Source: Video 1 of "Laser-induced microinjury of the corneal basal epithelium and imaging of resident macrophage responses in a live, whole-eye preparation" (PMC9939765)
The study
The authors image the cornea in whole, freshly enucleated mouse eyes by laser scanning confocal microscopy. They use high laser power, with a lipophilic membrane dye, to damage a small patch of basal epithelium, and film resident immune cells before and after.

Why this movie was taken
It appears to be one of two movies of the undamaged state, cited together in the text; the file has no descriptive caption, so this is inferred from file order and text. Eyes are from Cx3cr1 +/GFP mice, in which Cx3cr1-expressing immune cells, including resident corneal stromal macrophages, carry GFP. One greyscale panel, taken to be GFP (brighter = more signal); the region is described as the central-most cornea. Imaging was at room temperature with a 60x water-dipping lens and low laser power. The printed clock runs from 00:00:00 to 00:56:00, read as hours:minutes:seconds (about 56 min). Scale bar 20 µm.

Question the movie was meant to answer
What do the shape, outline and position of GFP-labelled cells do over time in a cornea that has not been injured?

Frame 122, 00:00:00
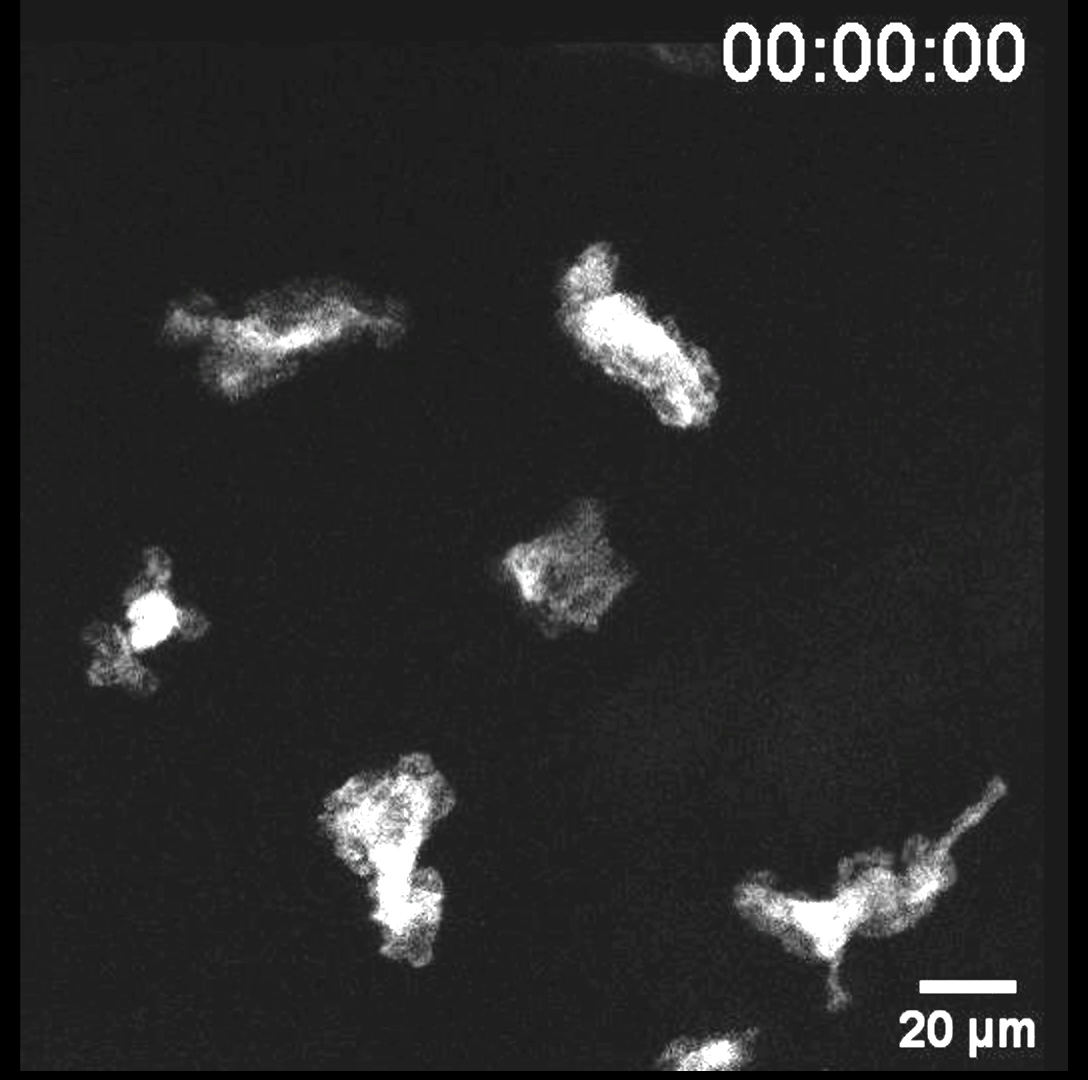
The resident immune cells of an uninjured central cornea stand spaced apart, about six fully in view, each holding its own patch of tissue without touching its neighbours. The movie's opening title names them resident stromal macrophages of an undamaged cornea; no depth or second marker is shown, so intraepithelial dendritic cells, the other common resident type in healthy mouse cornea (PMC9006562), are excluded only on that label. Collagen, keratocytes, nerves and epithelium carry no GFP, so the dark gaps are occupied tissue. One Cx3cr1 allele drives GFP, and the other still makes the fractalkine receptor.

In the mouse peritoneal lining, resident macrophages stay anchored in collagen while repeatedly extending protrusions to sample fluid, and also clear debris (PMC12193801). The freshly enucleated eye has no blood supply, so newly recruited leukocytes should not arrive, and room temperature probably slows actin-driven motion. This movie asks how much the cells reshape or move without a wound, the baseline for judging laser injury.

At the start the cells already differ in shape. One has a compact, bright body with short lobed extensions; another is a thin, faint sheet, probably flattened or partly outside the focal volume. A third stretches over 50 µm, with a slender process at one end. Ruffled, lobed margins suggest active membrane, but a single frame cannot show movement.

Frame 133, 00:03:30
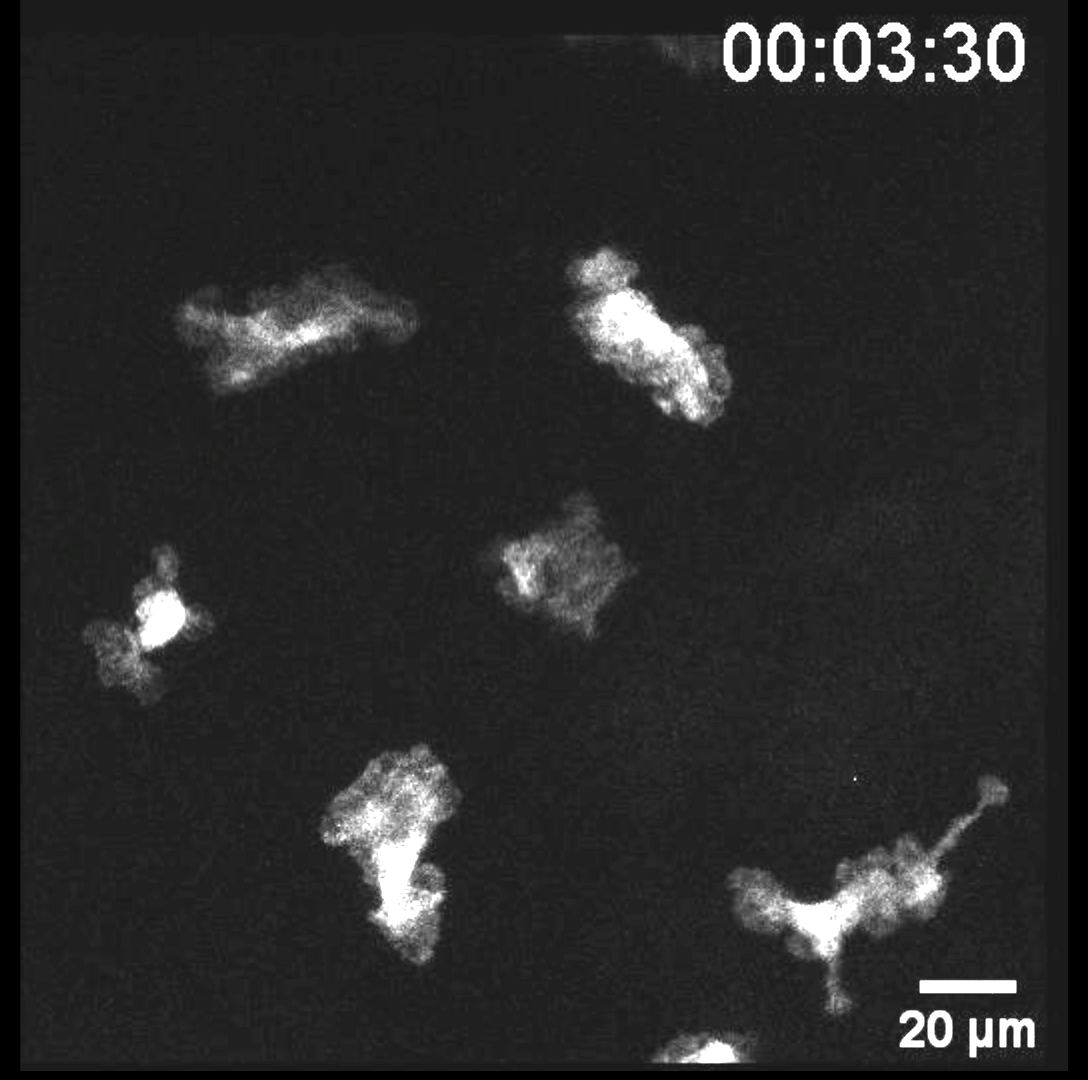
The resident cells are remodelling their edges while their bodies stay in place, so an uninjured cornea already has active immune-cell membrane within 3.5 minutes. The stretched cell shows it best: its straight process now ends in a rounded knob on a thinner shaft, with little change in reach, and the lobe at the opposite end has swollen. Cytoplasm may have moved into the tip, or the tip may have spread against collagen; GFP fills the cytoplasm and cannot tell these apart.

The bright elongated cell's end lobe has flattened and widened above a narrowed neck, and the faint sheet-like cell has pushed out a pointed corner. Local actin assembly and contraction probably drive these changes, with no shared direction that would suggest a common attractant.

Several bodies are displaced by about 2 µm, but neighbours in the same region move together, so slight tissue movement explains this better than crawling. The cells remain separate, and the ruffled margins noted earlier are indeed motile.

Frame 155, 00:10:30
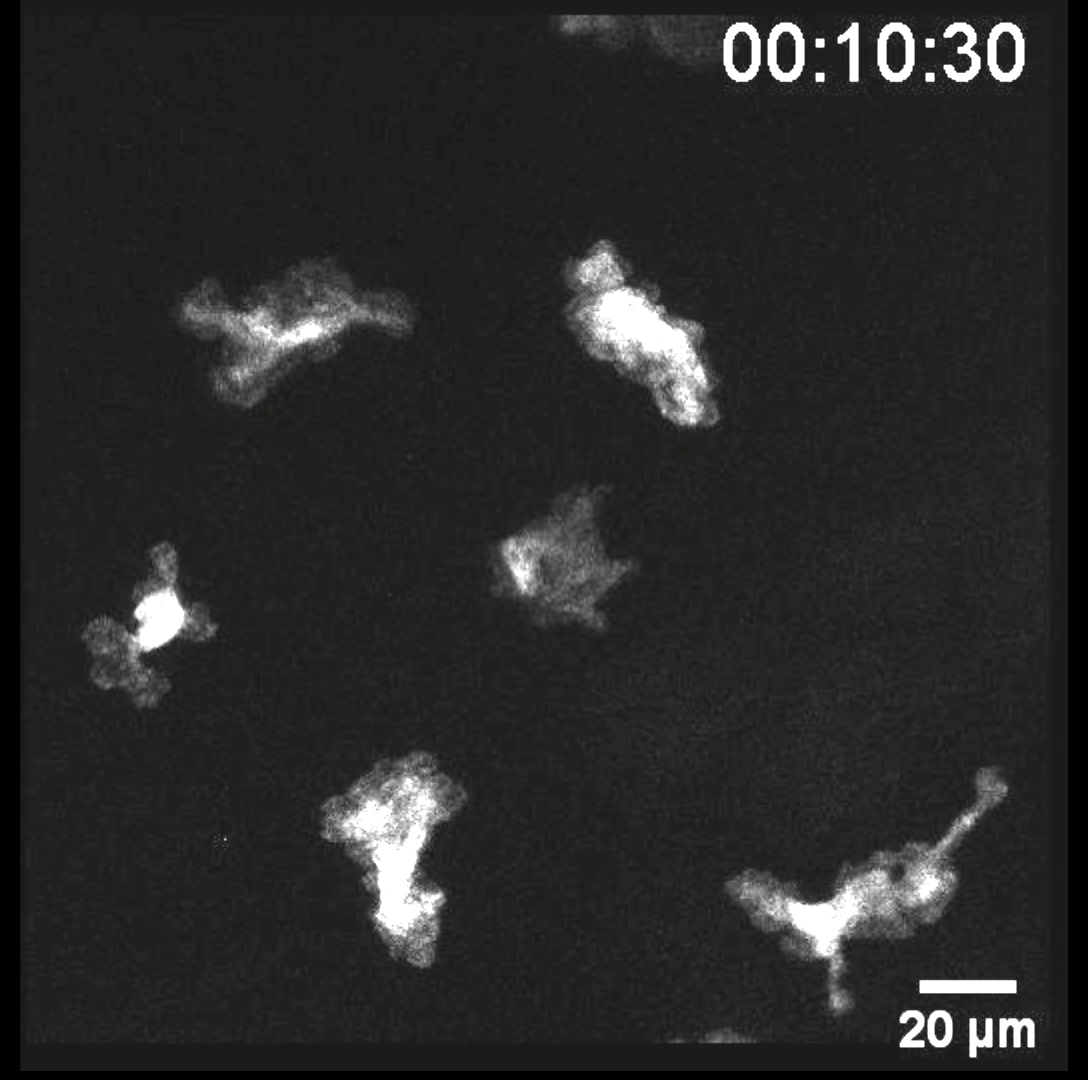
The resident cells keep exchanging one lobe for another around stationary bodies, with protrusion and retraction roughly balanced in each cell. In the stretched cell, the end lobe that had swollen by 00:03:30 has narrowed again, so that swelling was transient, while the knobbed process and the short side process keep their reach. These thin processes are probably adhered to collagen and outlast the broad lobes. A small dark gap has opened in the body near the knobbed process; it could be space between folded lobes or a GFP-excluding vacuole.

The faint sheet-like cell has drawn in its margin between its corners, leaving a star-like outline, as expected if contractile cortex pulls between adhesion points. The compact cell's broad lobe has divided into two, and the bright elongated cell has withdrawn a side ruffle.

No cell crosses to a neighbour. The partial cells at the field's edges change because the recorded area shifted, not because cells arrived or left.

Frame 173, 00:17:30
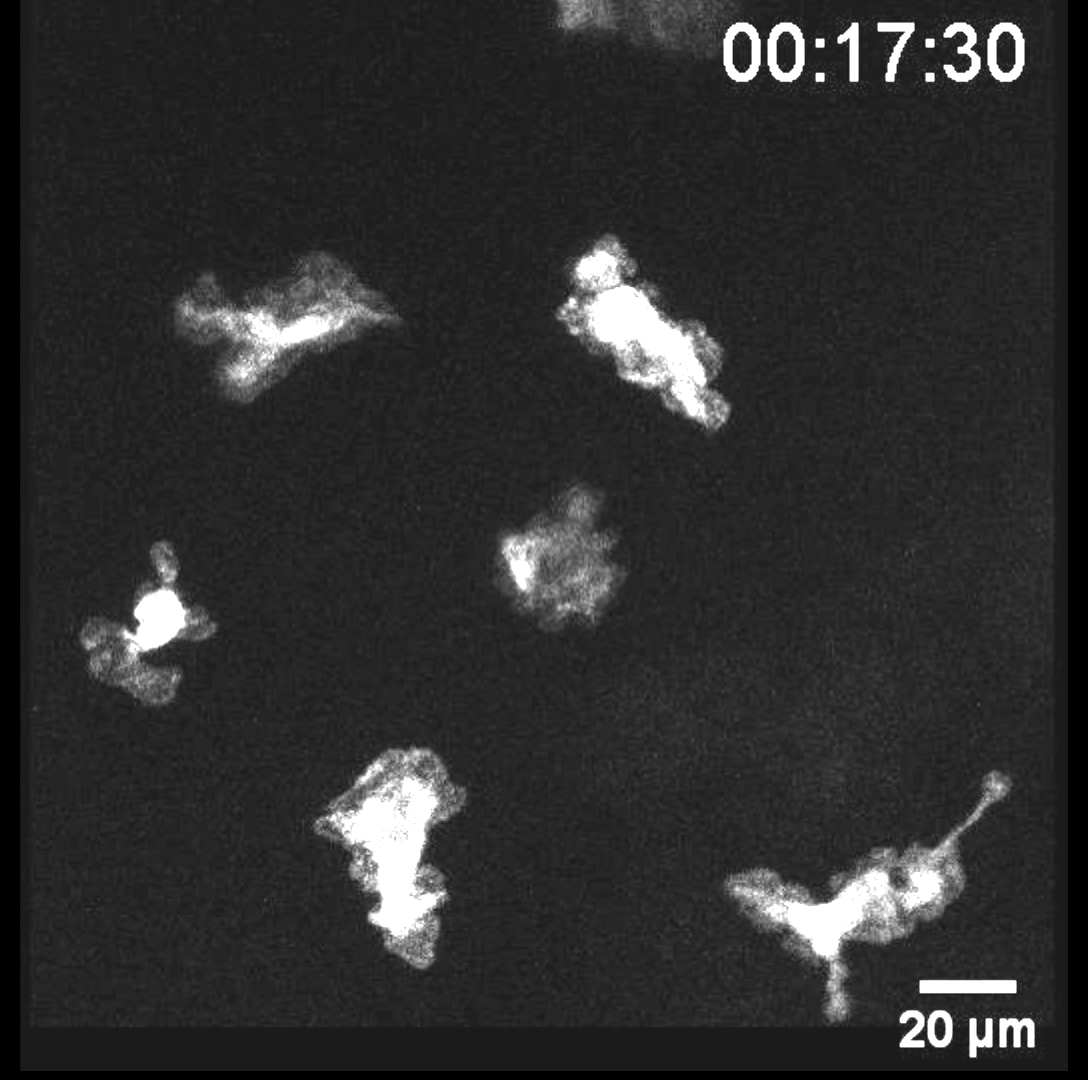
The resident cells continue to turn over their edges without moving their bodies, and this interval shows which parts last. The faint sheet-like cell has lost its star outline: its upper corner was already a rounded lobe by 00:14:00, and its side point then drew in as the margin became scalloped. Those corners were therefore brief contacts at most, probably released as actin-driven ruffles refilled the bays between them. The multi-armed cell near it did the opposite, tapering a blunt arm to a point, mostly in the first half of the interval.

The compact cell has swung one of its paired lobes sideways into a hook around an unmoved body. The stretched cell keeps its knob on an even thinner shaft, supporting durable anchorage. Its dark gap has now lasted seven minutes, so it is not a momentary fold, though a vacuole remains unproven.

All cells look brighter together, more likely a focus or display change than new GFP.

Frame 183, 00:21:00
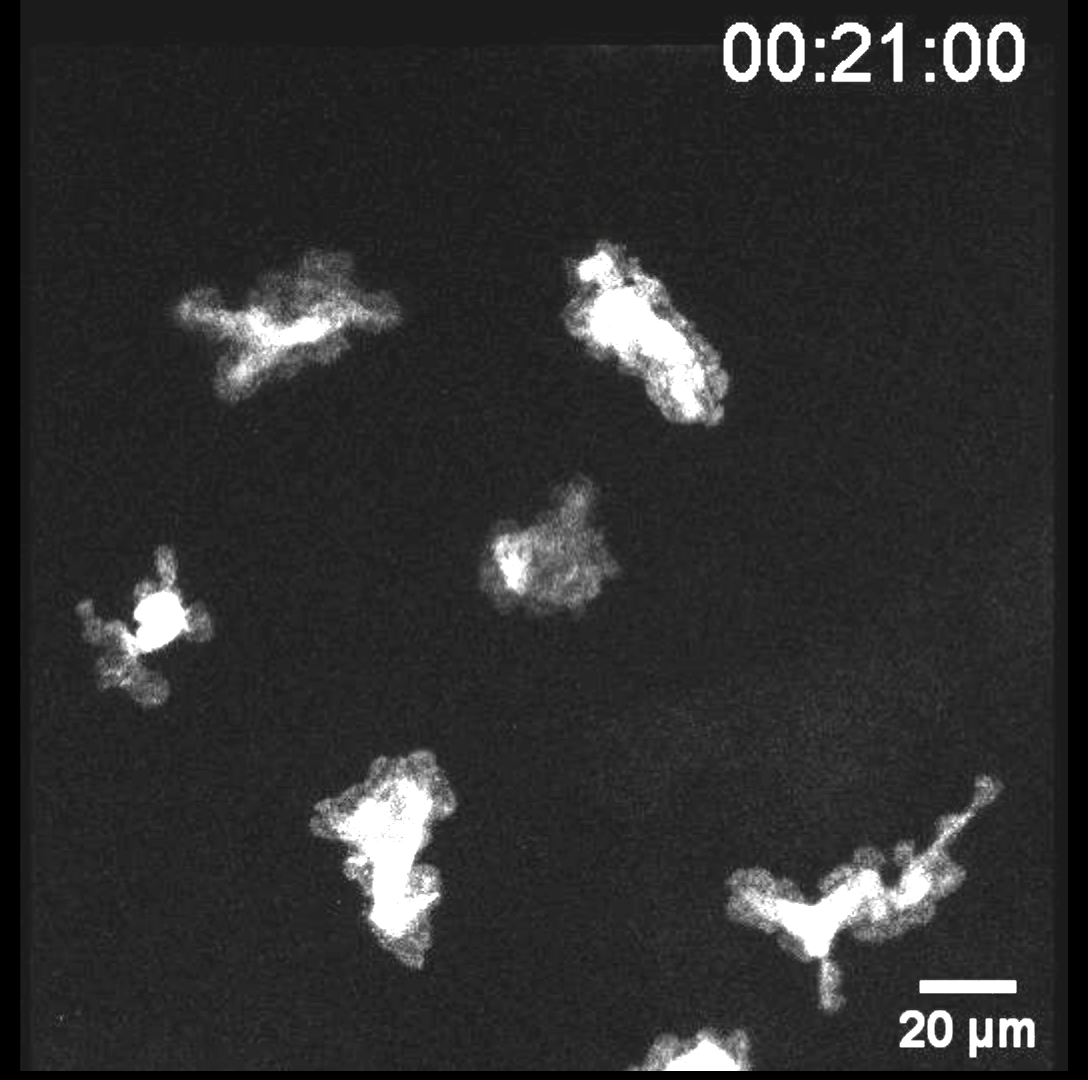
The resident cells are still reshaping around nearly fixed bodies, and several of the shapes they made earlier have now reversed. In the stretched cell, the long-lived dark gap has opened to the outside as a cleft between two lobes. This favours a space enclosed by folded lobes over a vacuole. Its thin process reaches about 2 µm less far and the knob has shortened slightly, while the shaft has roughly doubled in width toward its base and become uneven, perhaps as cytoplasm redistributes; its opposite tapered end has spread into a blunt, two-lobed edge.

The multi-armed cell has rounded off its recently sharpened arm, so that taper was temporary. The compact cell has drawn its hook back into a rounded lobe and, from a separate lobe, raised one thin, curled arm. The faint sheet-like cell has advanced a lobe on one side while broadening the base of its upper knob. Such uncoordinated exchange suggests local probing driven by actin rather than migration.

The cell now visible at one edge was exposed by a shift of the recorded area, so it is not evidence of recruitment.

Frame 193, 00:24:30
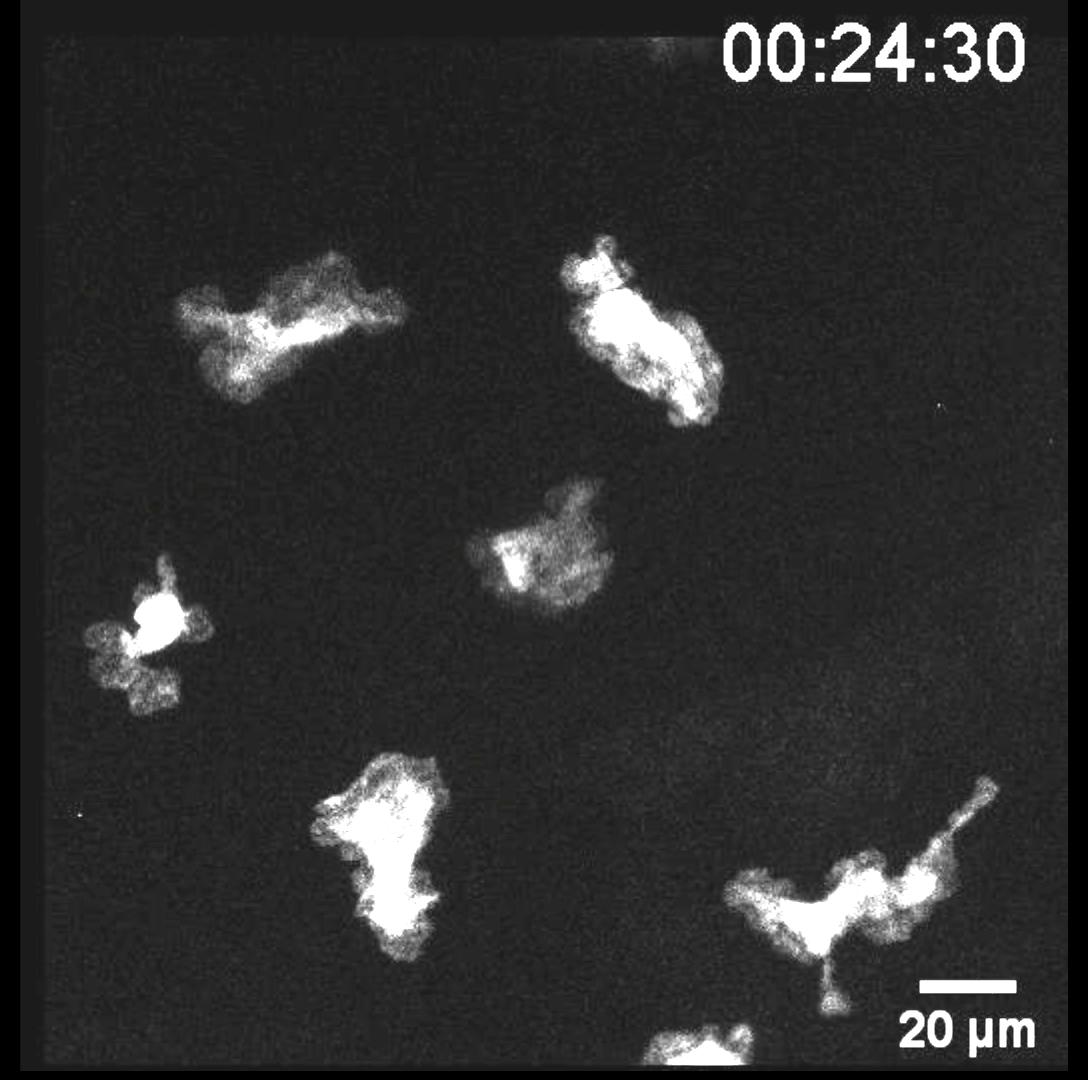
The resident cells are still trading one lobe for another around nearly fixed bodies, and thin processes continue to outlast the broad membrane around them. In the stretched cell, the short side process has drawn out into a narrow shaft with a swollen tip while keeping its reach, so it now resembles the long knobbed process. This fits a tip held against collagen while cytoplasm drains from the shaft, though GFP cannot show adhesion. The long process also keeps its reach, while lobes at its base have drawn in and the cell's cleft now lies wide open.

The compact cell has replaced its thin arm with a rounded lobe about 8 µm across. The bright elongated cell has withdrawn a side lobe that bridged the notch beside its end lobe, leaving the neck exposed on that flank; the neck itself has not narrowed measurably, so this is loss of a lobe rather than a constriction. The faint sheet-like cell has withdrawn its point on one side and extended a thin lobe on the other, while its brightest region shifts by less than 1 µm, so this is probing rather than clear crawling. Cells remain separate.

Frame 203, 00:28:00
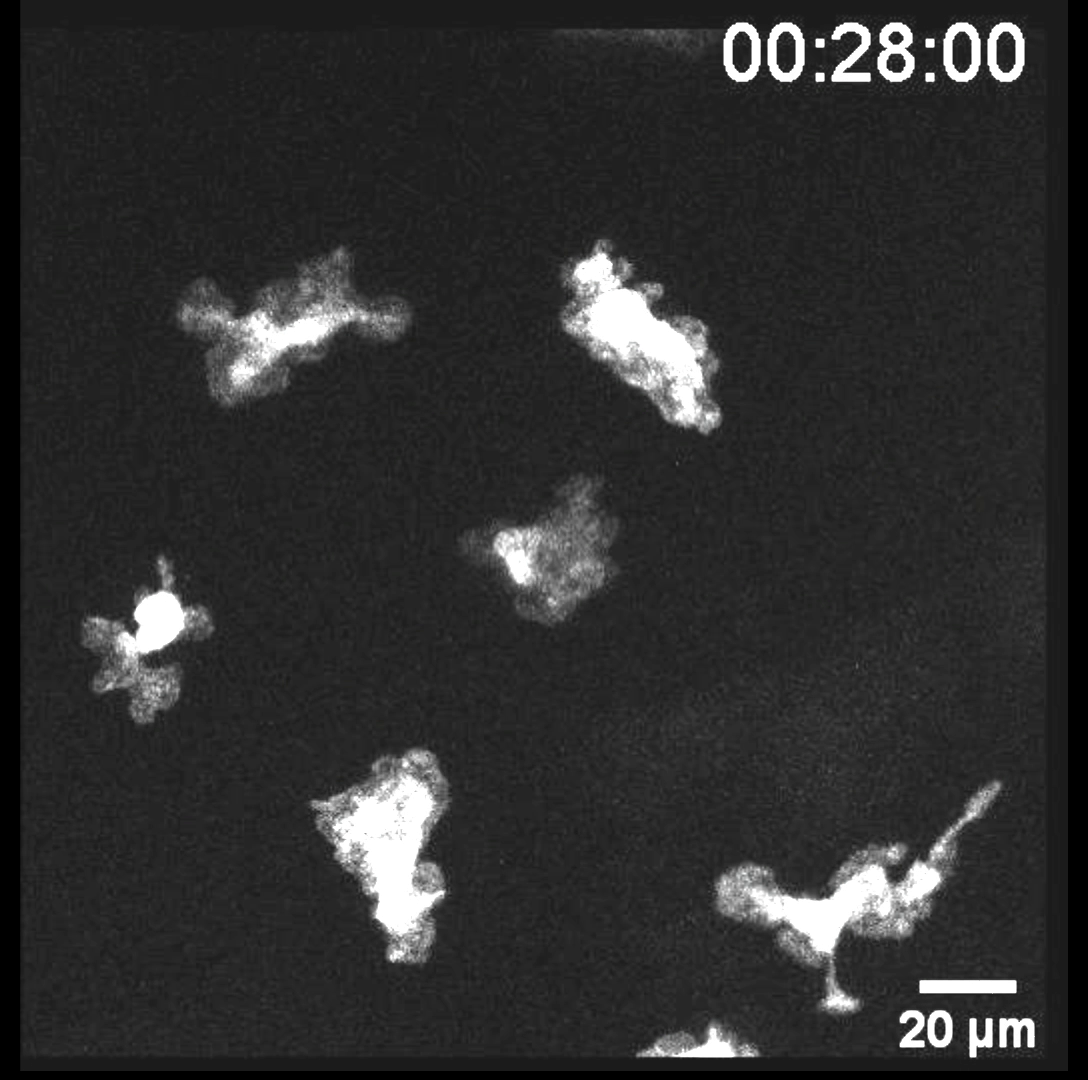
The resident cells keep reshaping around nearly fixed bodies, and several now carry rounder lobes on narrow necks. The stretched cell has swollen its blunt end into a lobe about 13 µm across, while the multi-armed cell has rounded one arm into a knob. Cortical contraction could push cytoplasm into such lobes, as could actin-driven spreading; stress in the excised eye may contribute, and frames 3.5 minutes apart cannot separate these.

The stretched cell's side process keeps its reach, but its tip has flattened into a foot nearly 10 µm wide across the shaft, as if spreading along a collagen surface. That would fit adhesion, but one frame cannot show whether the foot holds. Its long process has lost its knob, yet reaches slightly farther, so the knob is not needed to hold that length. A lobe has begun to arch over its open cleft.

The bright elongated cell has budded a small lobe about 4 µm across from its shoulder, beside a neck of little-changed width. The faint sheet-like cell has pushed out a lower lobe while its brightest region barely shifts. No cell approaches a neighbour.

